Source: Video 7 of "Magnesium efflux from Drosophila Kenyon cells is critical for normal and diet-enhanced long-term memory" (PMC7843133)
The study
The authors test how dietary magnesium and a magnesium transporter gene, unextended (uex), relate to olfactory memory in adult flies, and image magnesium inside Kenyon cells, the intrinsic neurons of the mushroom body.

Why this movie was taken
It is part of the live imaging of intracellular magnesium. An explanted, non-permeabilised brain (c739-GAL4/+; UAS-MagIC/+, normal uex) expresses the sensor MagIC in αβ Kenyon cells and receives 30 µM forskolin, which stimulates cAMP synthesis. MagIC joins Venus (green, magnesium-sensitive, with a lesser reported response to calcium) to mCherry (red, reference). Left: Venus above, mCherry below; the methods describe measuring both hemispheres. Right: mean-intensity plots beside each channel, x axis in seconds, apparently to about 830 s. Confocal time series at 0.5 Hz; the methods give 60 s of baseline before addition. A yellow '+FSK' label appears in some frames; its exact timing relative to the recording is unsure, and playback may loop. No scale bar.

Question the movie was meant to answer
How do the Venus and mCherry signals in these neurons behave over time when forskolin is applied, and do the two channels behave alike?

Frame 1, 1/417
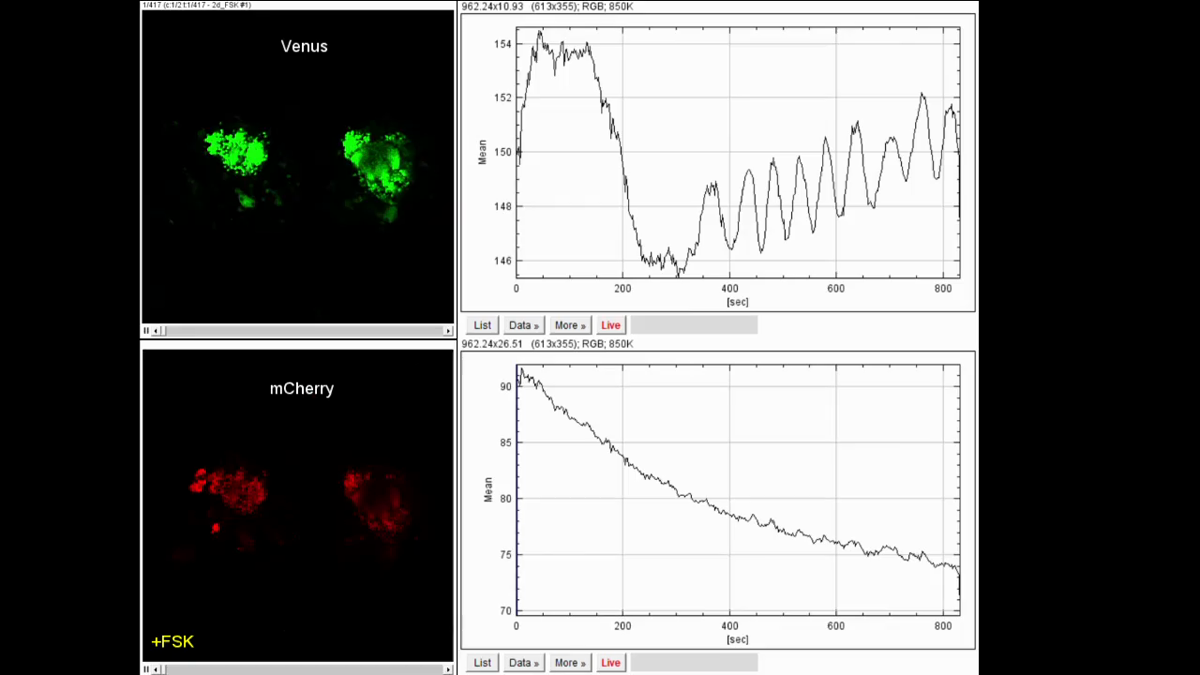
The αβ Kenyon cells in both hemispheres are at the start of the recording, with MagIC filling two clusters of small cell bodies at the back of the brain. The dimmer zone beside the bodies in one cluster is probably calyx, where their dendrites normally receive odour input. In Kenyon cells, modulators such as dopamine arriving together with odour-evoked calcium are known to drive the Rutabaga adenylyl cyclase, and the resulting cAMP supports memory (PMC4523784). Forskolin stimulates cyclase directly, so it tests whether cAMP alone can move intracellular magnesium. UEX, normal here, belongs to the CNNM family, whose members promote magnesium efflux. The family's cyclic-nucleotide-binding-like domain does not bind cAMP in mammalian CNNM4 (PMC6940986), so any cAMP effect is probably indirect, for example through protein kinase A.

At this instant mean Venus is near 150 and mCherry near 91. The '+FSK' label shows from the first frame, with no unlabelled stretch before it. In the companion magnesium and EDTA recordings the matching label appears after a short unlabelled stretch and the Venus change follows. Forskolin was therefore probably added at or before this start, though the 60 s baseline is then missing and the timing stays unproven.

The plots already display the whole run. Venus rises early, falls from about 154 to 146 between roughly 140 and 300 s, then oscillates about once a minute around a rising level. mCherry mainly declines, as expected of bleaching, with ripples a quarter to half as large in proportion. Shared movement or focus drift therefore explains only part of the Venus waves, leaving room for slow magnesium or calcium fluctuations.

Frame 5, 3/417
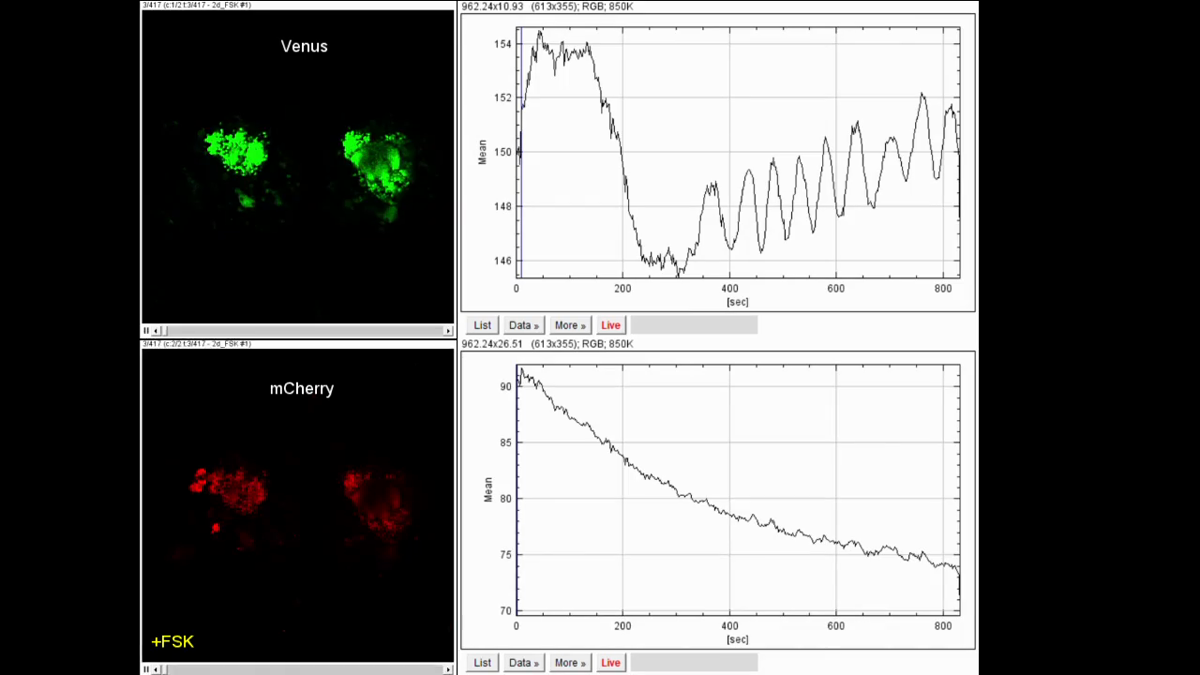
The αβ Kenyon cells did not visibly change over these two frames, about 4 s at 0.5 Hz. The cell bodies in both hemispheres hold their positions and their relative brightness in Venus and mCherry, so there is no abrupt magnesium shift large enough to see, and no tissue movement.

Both traces are also essentially flat in these seconds, Venus close to 150 and mCherry close to its starting level, so MagIC reports no response yet and bleaching has barely begun. If forskolin is already in the bath, as the label suggests, this is expected: the drug must reach the cells, cAMP must build up, and any effect on ion handling would follow later. If it is not yet in the bath, these are simply baseline samples. The explant is still newly illuminated, so settling of the tissue or of the sensor under the laser is possible in the samples that follow.

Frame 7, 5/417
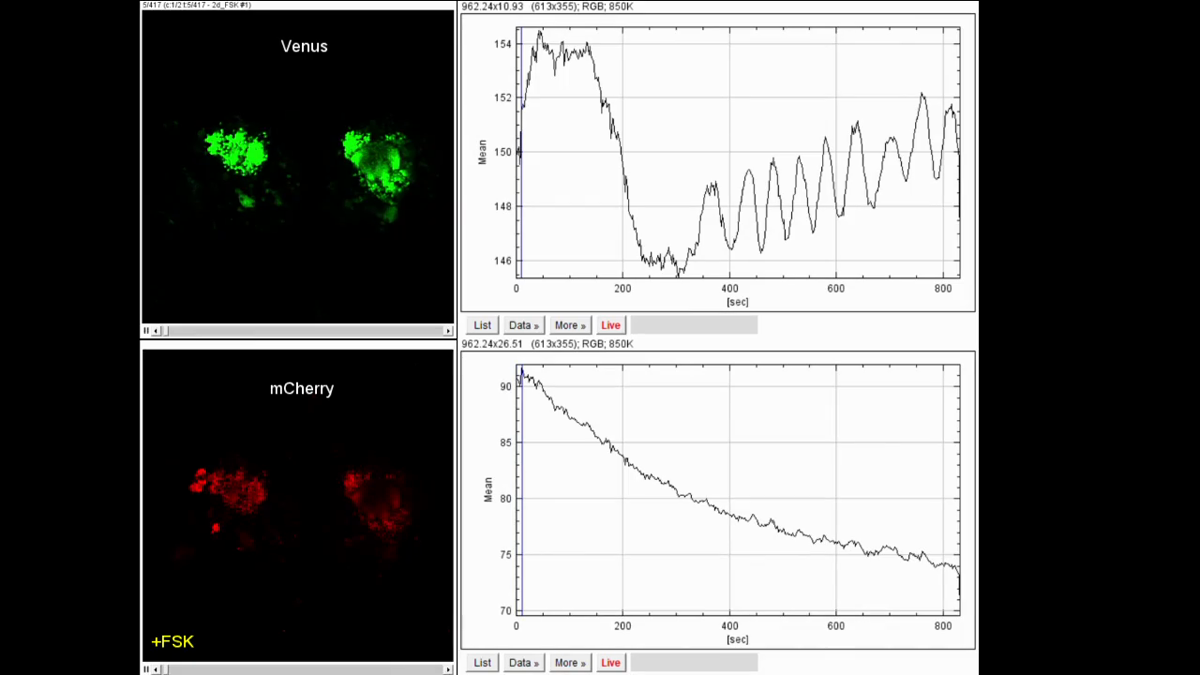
The αβ Kenyon cells again show no change visible by eye over another 4 s or so, but both clusters make a very small shared sideways shift at about 8 s, far less than one cell body wide. The two traces move with it: Venus and mCherry both dip slightly near 6 s and then step up by 1 to 2% between about 8 and 10 s. A change shared by the magnesium-sensitive half of MagIC and its reference, at the moment the tissue shifts, is better explained by movement or focus settling than by magnesium. It could mark disturbance of the bath, perhaps by the drug addition, but that is a guess.

The two halves also differ between cells. A few bodies at the outer edge of one cluster, and an isolated one nearby, are bright in mCherry but have little matching Venus. They could be low in magnesium, but damaged cells or mCherry persisting in lysosomes, where Venus is quenched by acid, are at least as likely.

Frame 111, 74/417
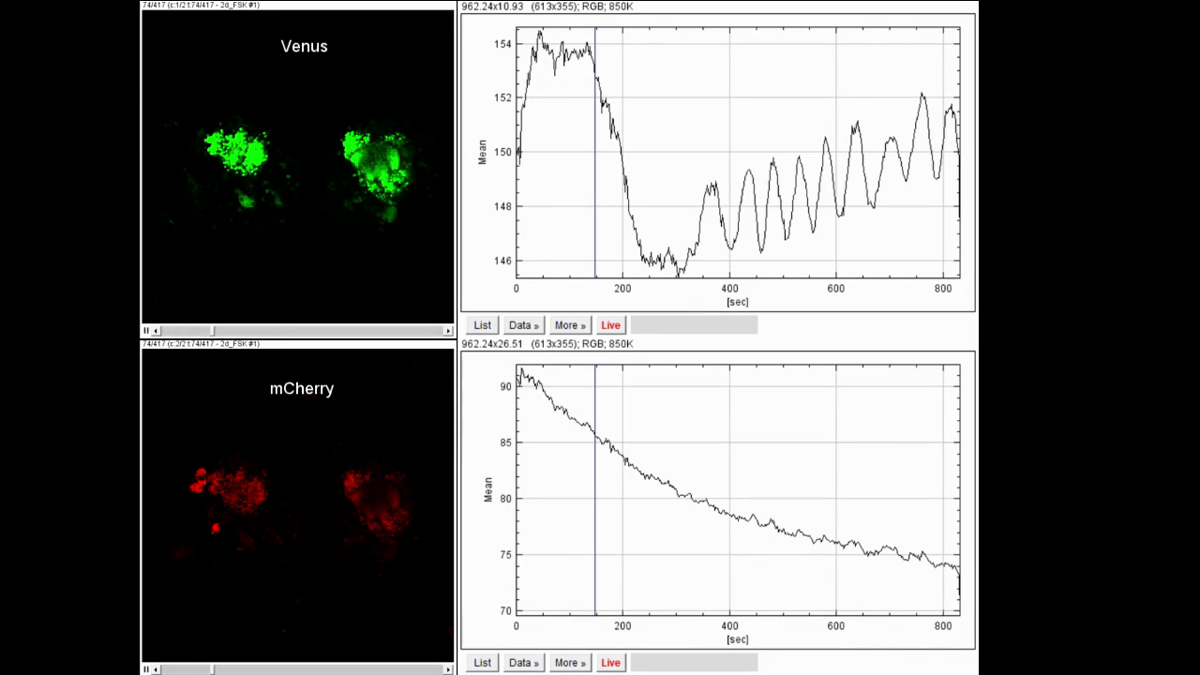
The αβ Kenyon cells have come through the Venus rise and plateau and, at about 146 s, are just entering the fall. Mean Venus peaked near 154.5 at about 45 s, held around 153.5 from about 60 to 140 s, and is now near 153. mCherry dropped from about 91 to 86, roughly 6%.

The early rise was one-sided. Unsaturated cells in the cluster with the calyx-like zone brightened in Venus by 6 to 7% in the first 45 s, against about 1% in the opposite cluster, and mCherry in the calyx-side cluster also edged up while it faded on the other side. Forskolin in the bath should reach both hemispheres, so local settling or focus change probably contributed much of this rise. In a companion brain both channels also rose before magnesium was added.

Venus holding its level while its partner fades could mean that slowly rising magnesium offsets bleaching, or simply that Venus bleaches less. The downturn near 140 s is not Venus-only: mCherry also steepens there, from under 3% to about 7% per 100 s. Less magnesium or a calcium effect may contribute, but part of the turn looks shared. The '+FSK' label, shown only over the first 25 s or so, is gone.

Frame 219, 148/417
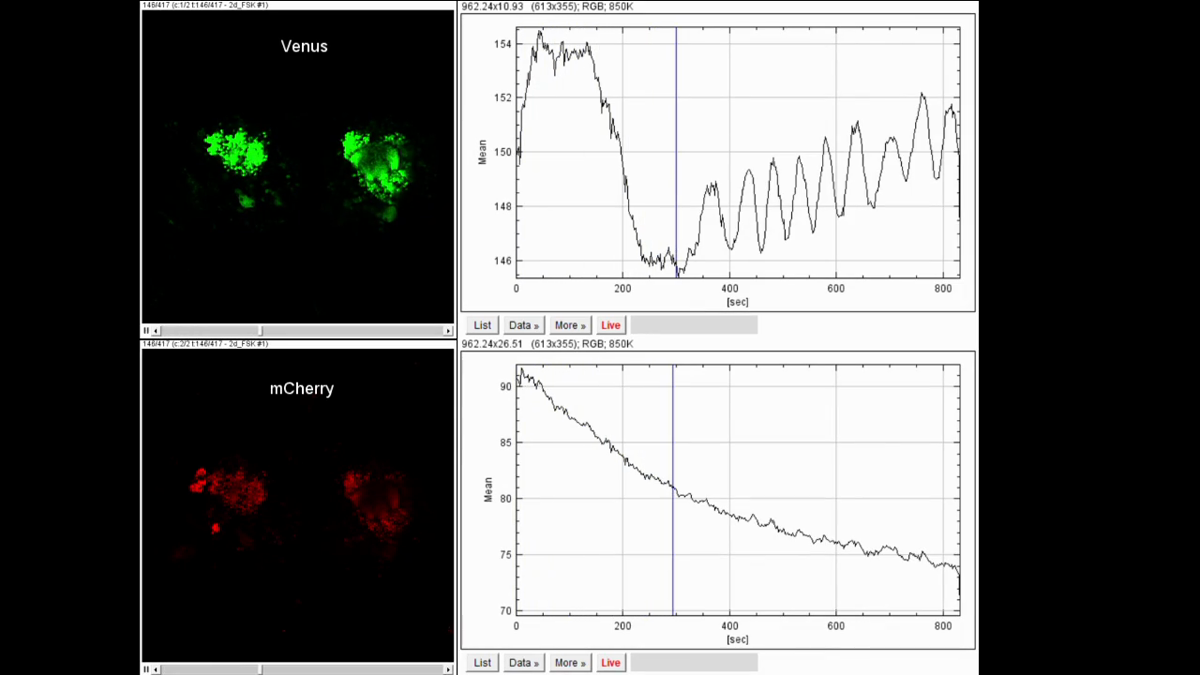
The αβ Kenyon cells have gone through the whole Venus fall and now sit at its floor, at about 290 s. Both clusters dimmed, their unsaturated cells losing about 5% of Venus on the calyx side and 7% on the other, so unlike the early rise this phase involves both hemispheres. Cell bodies keep their places and pattern, with no obvious gain or loss of individual cells. Mean Venus dropped from about 153 to 146, fastest between roughly 190 and 240 s, then stayed nearly level for about a minute.

In proportion, this fall is about 5%, and mCherry fell by a similar amount, from near 86 to 81, so the Venus/mCherry ratio barely changed. mCherry also faded about twice as fast during the Venus fall, near 5% per 100 s, as during the plateau or the floor. Bleaching does not normally speed up and slow down again, so part of the fall is probably a shared optical change. A modest change in magnesium or calcium may account for the rest.

If forskolin was present from early on, several minutes have passed without a clear Venus-only response, so any cAMP effect on ion handling must be slow, small or masked.

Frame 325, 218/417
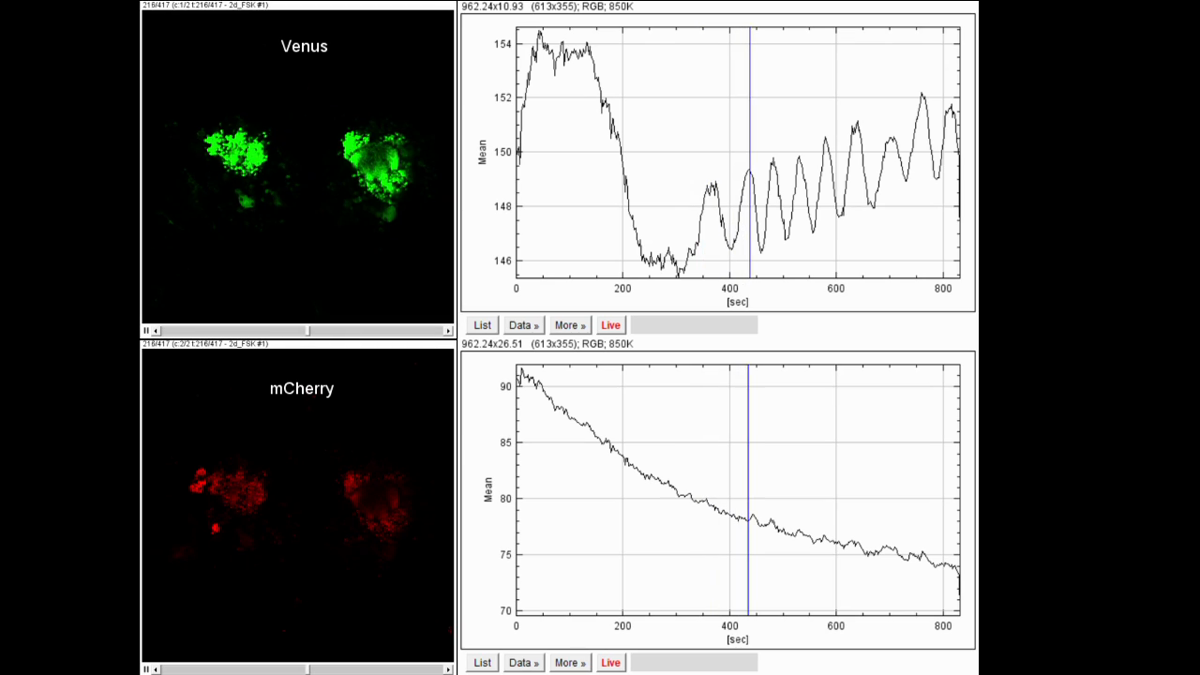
The αβ Kenyon cells have left the Venus floor and begun to oscillate: mean Venus rose from about 145.5 near 305 s to 149 near 370 s, dipped to about 146.5 near 405 s, and is now reaching a second peak of 149.3, at about 430 s. The second rise took only about half as long as the first.

mCherry fell another 3 to 4% to about 78, with no clear match to the first wave, so the Venus/mCherry ratio rose by about 6%. This fits magnesium moving in and out of the cytosol, probably through delayed feedback between entry, extrusion and buffering; UEX may contribute, but this movie cannot show that. Calcium remains possible.

The wave is not confined to a few cells. Both clusters rise, dip and rise together, by about 2 to 3% and 1 to 2% respectively, with the larger second rise on the calyx side. It is spread through cell bodies and the calyx-like zone without the paired bright and dark edges that sideways movement would give, and the clusters do not move in step with it. Many cells in both hemispheres are therefore in phase, from a common drive or a shared optical change along the focus axis.

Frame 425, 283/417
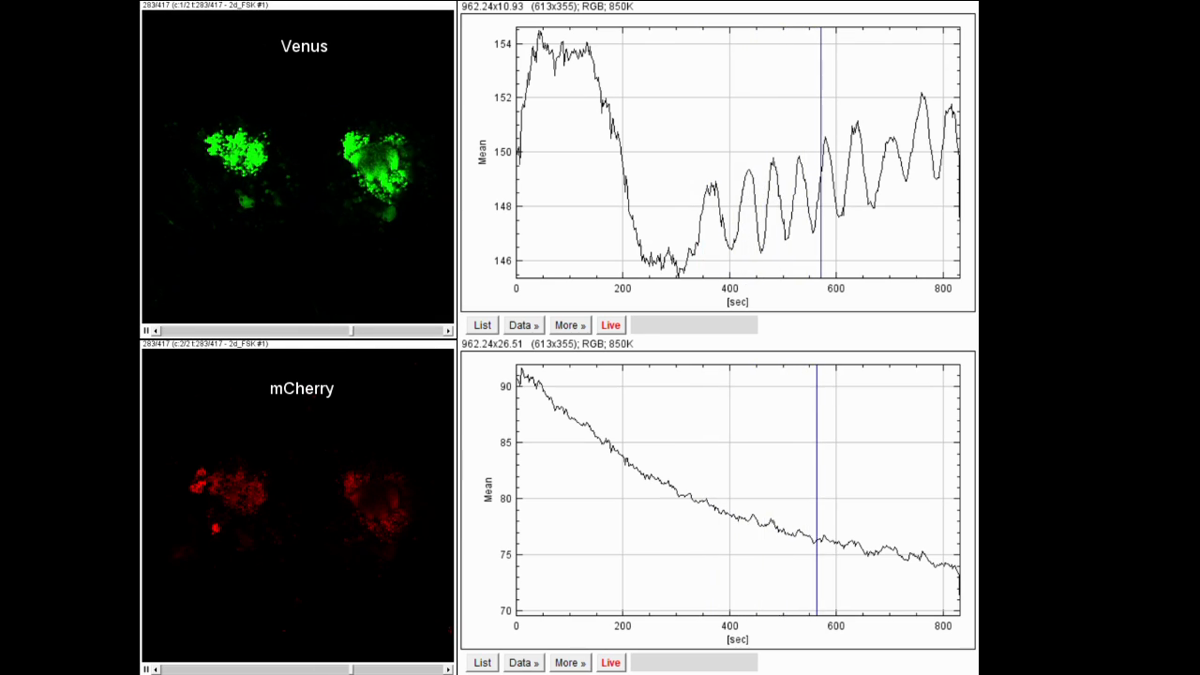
The αβ Kenyon cells have settled into a regular rhythm. Since the last peak, mean Venus has gone through three troughs (about 146.4, 146.8 and 147.1) and two peaks (near 149.7 at 480 s and 149.8 at 530 s), and is now climbing again at about 564 s. Peaks come every 45 to 50 s, against roughly 65 s for the first cycle, with a fairly steady 2% swing, and both clusters keep time. Sustained waves like this suggest delayed negative feedback in ion handling, perhaps magnesium entry and extrusion tuned by cAMP, with phosphodiesterase or calcium feedback as alternatives.

The creeping baseline of the mean hides opposite drifts. From trough to trough Venus rises in the calyx-side cluster by about 3% but falls in the other by 1 to 2%. The 2 to 3% gain in the mean Venus/mCherry ratio is therefore poor evidence of a general magnesium gain; local focus drift or unequal bleaching is likely.

Small mCherry bumps near 445, 480 and 530 s roughly match the Venus peaks, strengthening my caution about bleed-through or slight focus shifts. In proportion they are about a quarter of the Venus swing, so they would account for only part of it.

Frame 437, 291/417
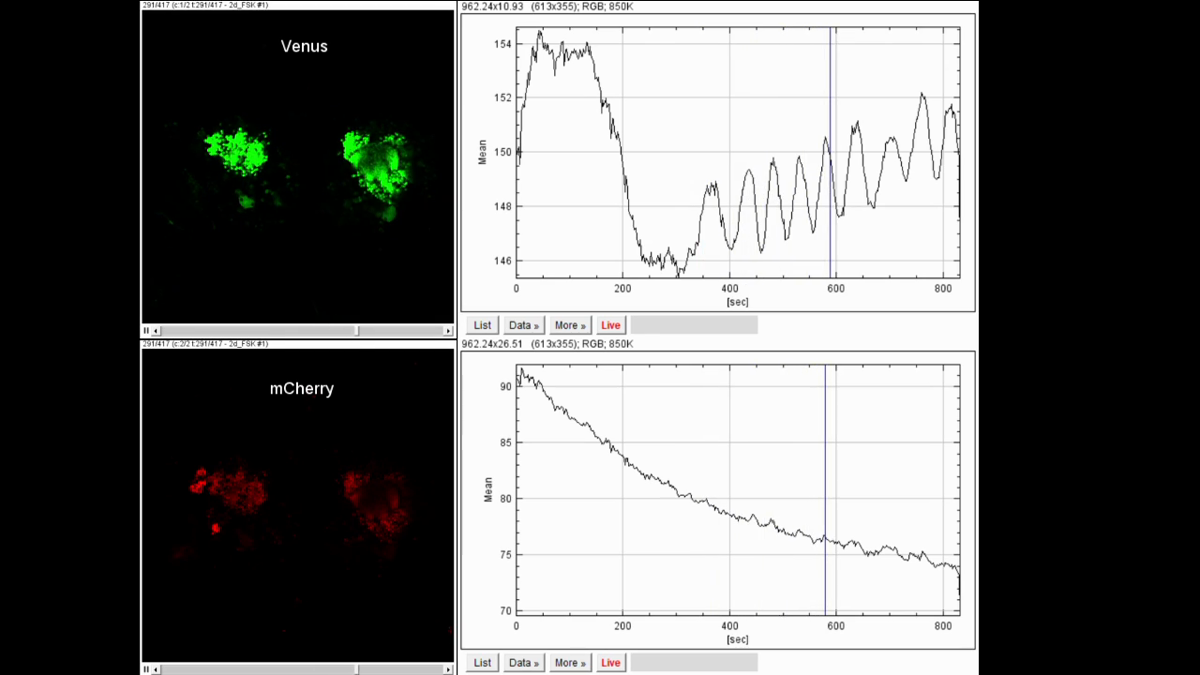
The αβ Kenyon cells complete the upstroke of another wave, and mean Venus reaches about 150.5 near 580 s, the highest peak of the rhythm so far. It comes about 50 s after the last one, so the timing holds while the peak edges up. From the trough near 556 s, Venus gained about 2.4% in some 25 s. That is slow for a single calcium spike, and fits gradual magnesium entry, release from buffers or slower extrusion. A slow calcium wave is still possible. The cells brighten in both hemispheres at once, too little to see by eye: unsaturated cells gain about 2.5% in the calyx-side cluster and just over 1% in the other, which keep their places.

mCherry rises by roughly 0.5% at the same peak, so a shared optical component or bleed-through probably contributes, but is too small to explain most of the swing.

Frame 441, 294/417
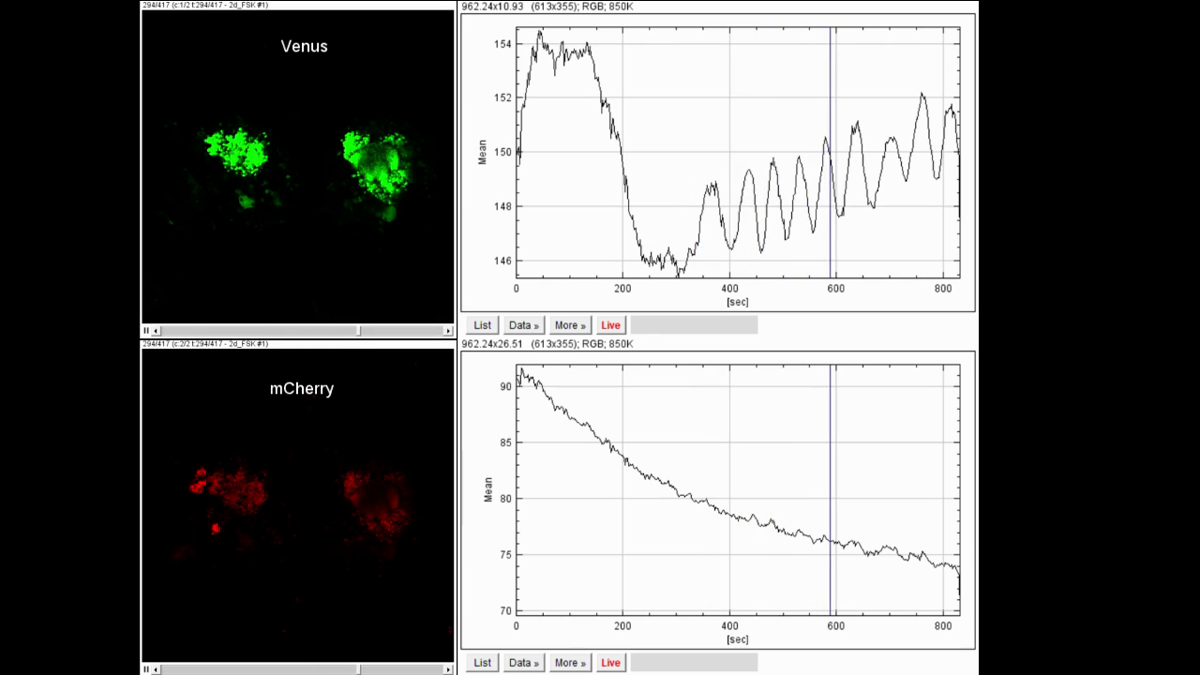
The αβ Kenyon cells have just passed the crest of this wave. In about 6 s, mean Venus slips from about 150.5 to 149.8, starting a descent that the trace carries to a trough near 147.6 at about 608 s. At roughly 2% in under 30 s, the fall is about as gradual as the preceding rise. If magnesium drives it, extrusion or rebuffering must be overtaking entry at a similar pace. A slow calcium decline could look the same. Cell bodies show no visible change in either hemisphere, as expected for under 1%.

mCherry also drops by about 0.5% here, from near 76.6 to 76.2, more than the slow bleaching trend predicts for 6 s. The Venus/mCherry ratio therefore barely moves, so this short stretch cannot separate a magnesium fall from a shared optical change or bleed-through. Only the full downstroke, where Venus loses more than mCherry, still favours an ionic contribution.

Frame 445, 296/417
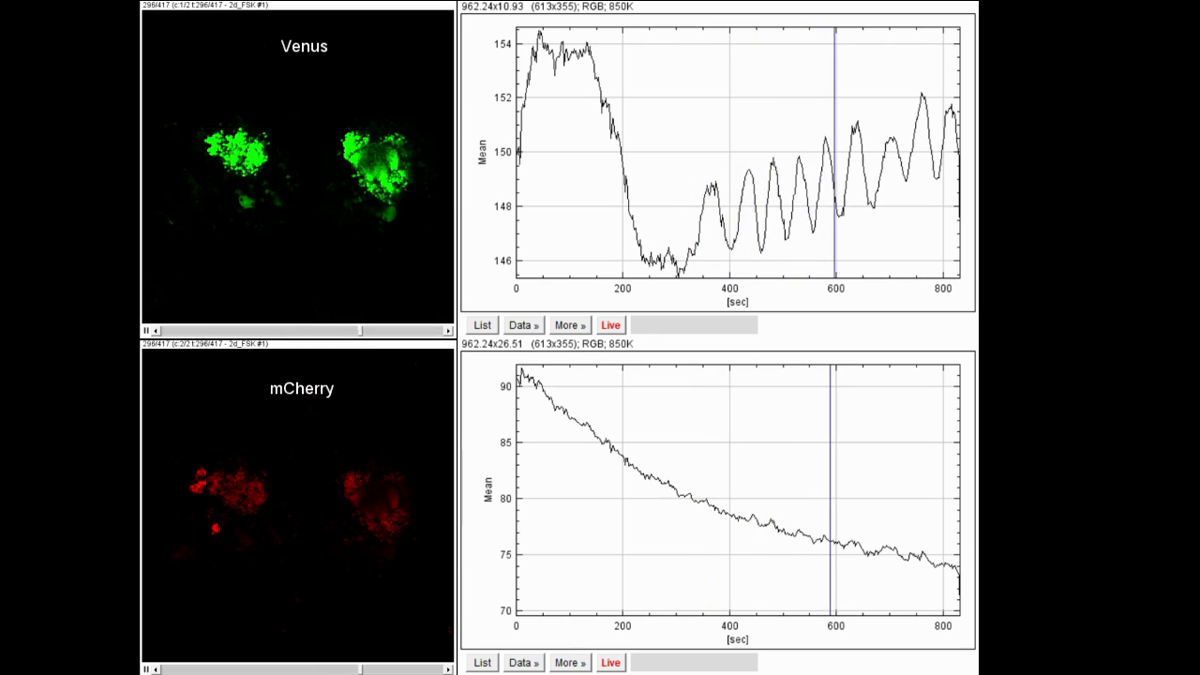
The αβ Kenyon cells are in the steep middle of the downstroke. The frame count gives about 590 s, while the Venus marker is already near 597 s and the mCherry marker still near 589 s, so I compare the traces at matched times rather than by the markers. Between those two times mean Venus falls from about 149.8 to 148.5, close to 1%, while mCherry stays almost level at around 76.

Unlike the stretch just after the crest, the Venus/mCherry ratio now drops, so a shared optical change cannot explain most of the fall. Net magnesium removal from the cytosol, by extrusion or rebuffering, is a plausible cause, with a slow calcium decline the main alternative. The loss is too small to see by eye, but unsaturated cells in both clusters are already dimming slightly, so the downstroke is common to the two hemispheres rather than the work of a few cells on one side.

